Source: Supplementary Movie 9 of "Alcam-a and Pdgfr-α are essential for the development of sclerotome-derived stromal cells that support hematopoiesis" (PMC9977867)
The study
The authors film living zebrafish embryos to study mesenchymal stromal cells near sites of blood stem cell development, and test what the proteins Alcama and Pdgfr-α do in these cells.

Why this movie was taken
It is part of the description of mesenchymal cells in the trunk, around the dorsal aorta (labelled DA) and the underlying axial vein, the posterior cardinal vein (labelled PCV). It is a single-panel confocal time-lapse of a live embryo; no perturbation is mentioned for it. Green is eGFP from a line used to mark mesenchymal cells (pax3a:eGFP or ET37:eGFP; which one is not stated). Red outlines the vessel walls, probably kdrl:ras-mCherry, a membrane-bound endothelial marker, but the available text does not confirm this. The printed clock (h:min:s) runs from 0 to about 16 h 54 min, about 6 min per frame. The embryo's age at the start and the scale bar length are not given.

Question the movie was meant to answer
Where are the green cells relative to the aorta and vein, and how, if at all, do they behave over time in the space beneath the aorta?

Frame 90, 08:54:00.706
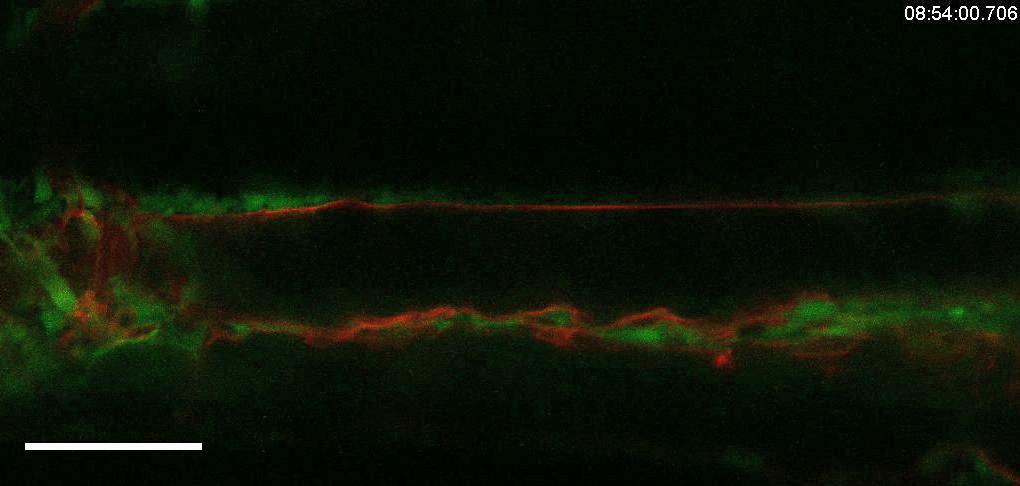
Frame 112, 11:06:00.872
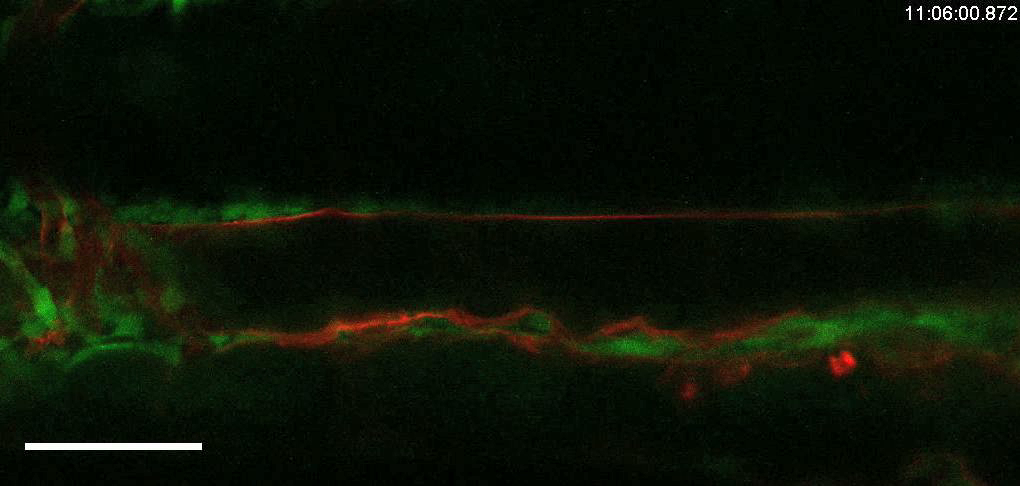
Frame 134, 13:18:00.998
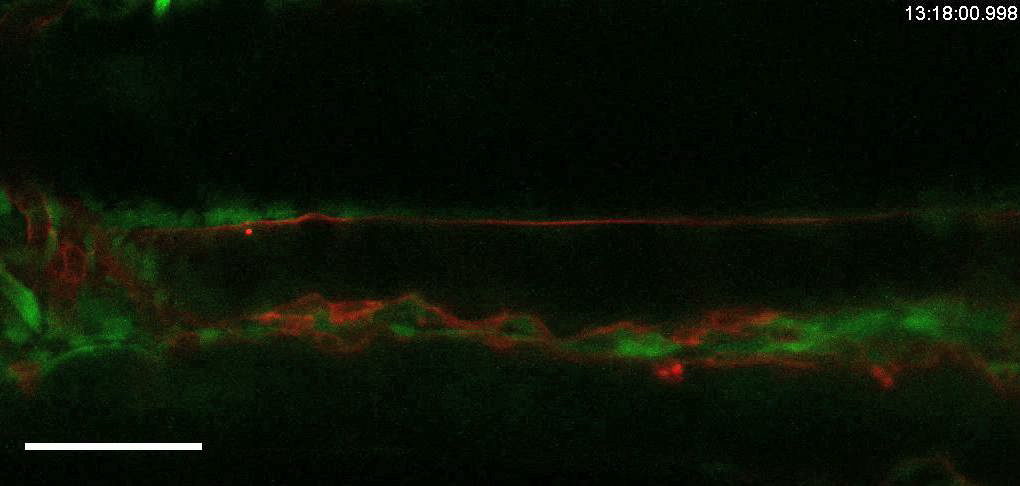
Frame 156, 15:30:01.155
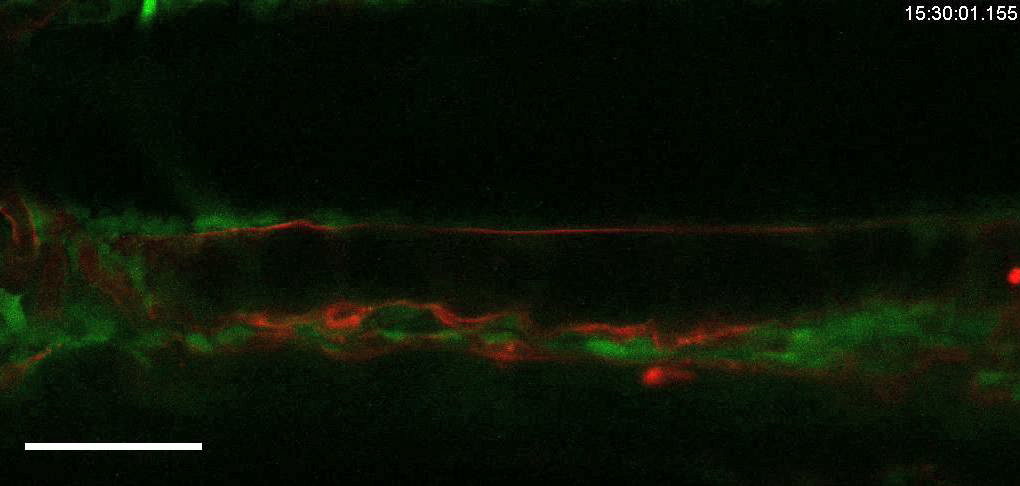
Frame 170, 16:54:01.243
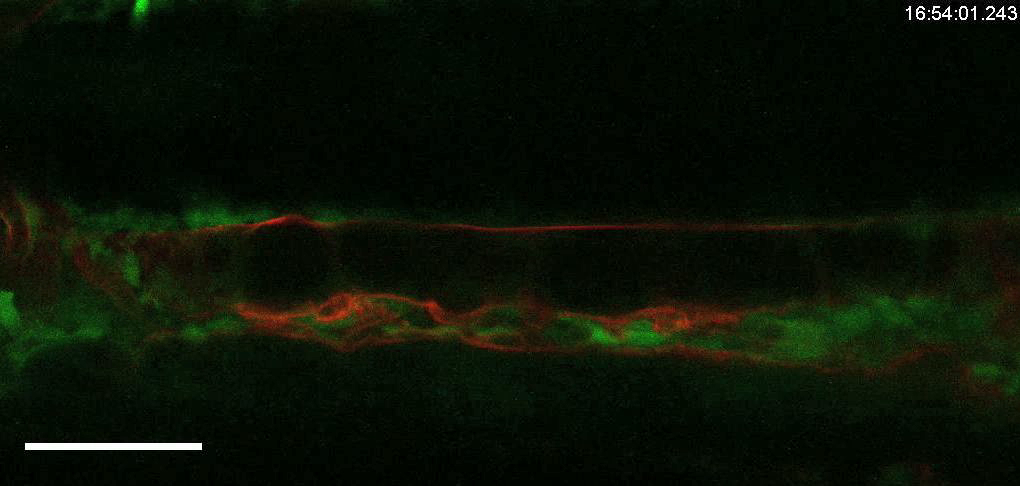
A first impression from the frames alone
A granular visitor appears to enter the stromal seam from the vein and spends about an hour among eGFP cells. Seen in frames: a granular kdrl-like mass moves along the venous roof between frames 141 and 150. By frame 155 it is in a pocket above a thin kdrl line. It overlaps eGFP stroma at frame 160, is wedge-shaped at 165 and gone by 170. This route is opposite to a blood precursor leaving for the vein. Inference: a phagocyte may be crossing the wall to inspect stroma or remove dead endothelial or blood precursor cells. Zebrafish macrophages are known to patrol sites of blood stem cell development. If it recurs, the stromal space is a shared workplace for stroma, endothelium and immune cells rather than only an exit route.

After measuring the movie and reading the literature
Debris-laden cell seen in seam beneath aorta
In one live zebrafish embryo, a shape-changing body packed with red vessel-marker granules sat on the vein's roof for over an hour and then showed within the stroma-filled gap between vein and aorta for about an hour, although a single optical level cannot prove that it crossed the vein wall.

Between the embryonic aorta and the vein lies a thin seam of stromal cells, through which new blood stem cells pass on their way to the vein. The first reader saw a granular red body apparently going the other way. What cannot be tested comes first: with one optical level every six minutes and no macrophage marker, neither passage through the wall nor the body's identity can be shown.

What is seen is one apparent entry in one embryo, filmed from 42 hours. A mulberry-like mass appears on the venous roof at frame 140 and reshapes there for 14 frames. Staying put beside flowing blood while changing shape suggests an attached living cell. At 154 it straddles the wall; at 155-161 it lies about 3-5 µm above the line of the neighbouring wall, overlapping real green signal rather than bleed-through. By 166 it is gone, after about an hour.

Several results weaken the crossing. A separate red line below the body is clear in only 4 of 11 frames and nearly missing at 163. Height alone misleads: it gave -5.4 µm for a body plainly in the vein under a concave stretch of roof. The mass is lost at 157, granules show at the luminal edge at 162, and the red-outlined pocket that it fills was there before and remains after. It may have pushed in beside a resident cell, passed in front of it, or lost material to it.

Entry is also uncommon. Of 14 track fragments of large bodies along the central roof, which are not 14 cells, one was followed by signal in the seam. A second body spends frames 68-79 in a hollow bordered by GFP cells, but how it got there is unseen. No other movie can test it.

The likeliest account is still a macrophage loaded with vessel or blood-precursor membrane. The nearest paper opened, PMC8115330, places mobile macrophages between aorta and vein and on the outer vein wall at this age; PMC9524573 shows macrophages taking up stem cell material in the tail. The source paper does not mention phagocytes here, and neither Figure 7 nor Supplementary Figure 6, whose scheme has blood cells leaving by the vein, shows the event.

What might be new is only the direction and the cargo, from one sequence. Fast volumes with a macrophage marker, in more embryos, would settle whether the wall opens.

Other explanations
1. Venous recess, or body in front of or behind the seam, optically overlapped (25%). For: dimming 154-157, pre-existing pocket, lower line weak in 7 of 11 frames, roof concavity gave a false -5.4 µm elsewhere. Against: sharp granules at 159-162, clear line below in 4 frames, raised green.
2. Resident endothelial or HSPC-like cell in the roof takes up the material (15%). For: red-outlined cell-sized ring at 139-149 and 168-170 where the granules go. Against: they move as one mass and are all gone by 166.
3. Apoptotic cluster or dying resident cell (10%). For: mulberry look. Against: it arrives at 140 already formed, reshapes actively, and the compartment survives.
4. Drift or display artefact (under 5%): drift is slow, neighbours do not jump.

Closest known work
Nearest: PMC8115330 (opened). Macrophages lie between aorta and vein and on the outer vein wall at 30-60 hpf, change shape within minutes, move in 3D, and round up on entering the bloodstream. Same: place, age, behaviour. Left as possibly new: direction vein to seam, vessel-marker cargo, GFP stroma as neighbours; passages read, not the videos.
PMC9524573 (opened): macrophages take up fluorescent HSPC material; tail niche, 56-106 hpf. Differs in site.
PMC5493593 (opened): macrophages in and leaving the AGM; no vein-to-seam crossing in passages read.
PMC13370947 (abstract only): niche endothelial scavenger receptors, background for rival 2.

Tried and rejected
Automated event rate: flagged aortic floor and shifting wall, unusable. Height above wall as sole criterion: rejected after the false positive at frame 39. Red-to-green bleed: rejected. Same body from frame 134: rejected. Granules under the aortic floor at 125-132: perhaps aortic-floor cells, not counted. Movies 6 and 8: cannot test.

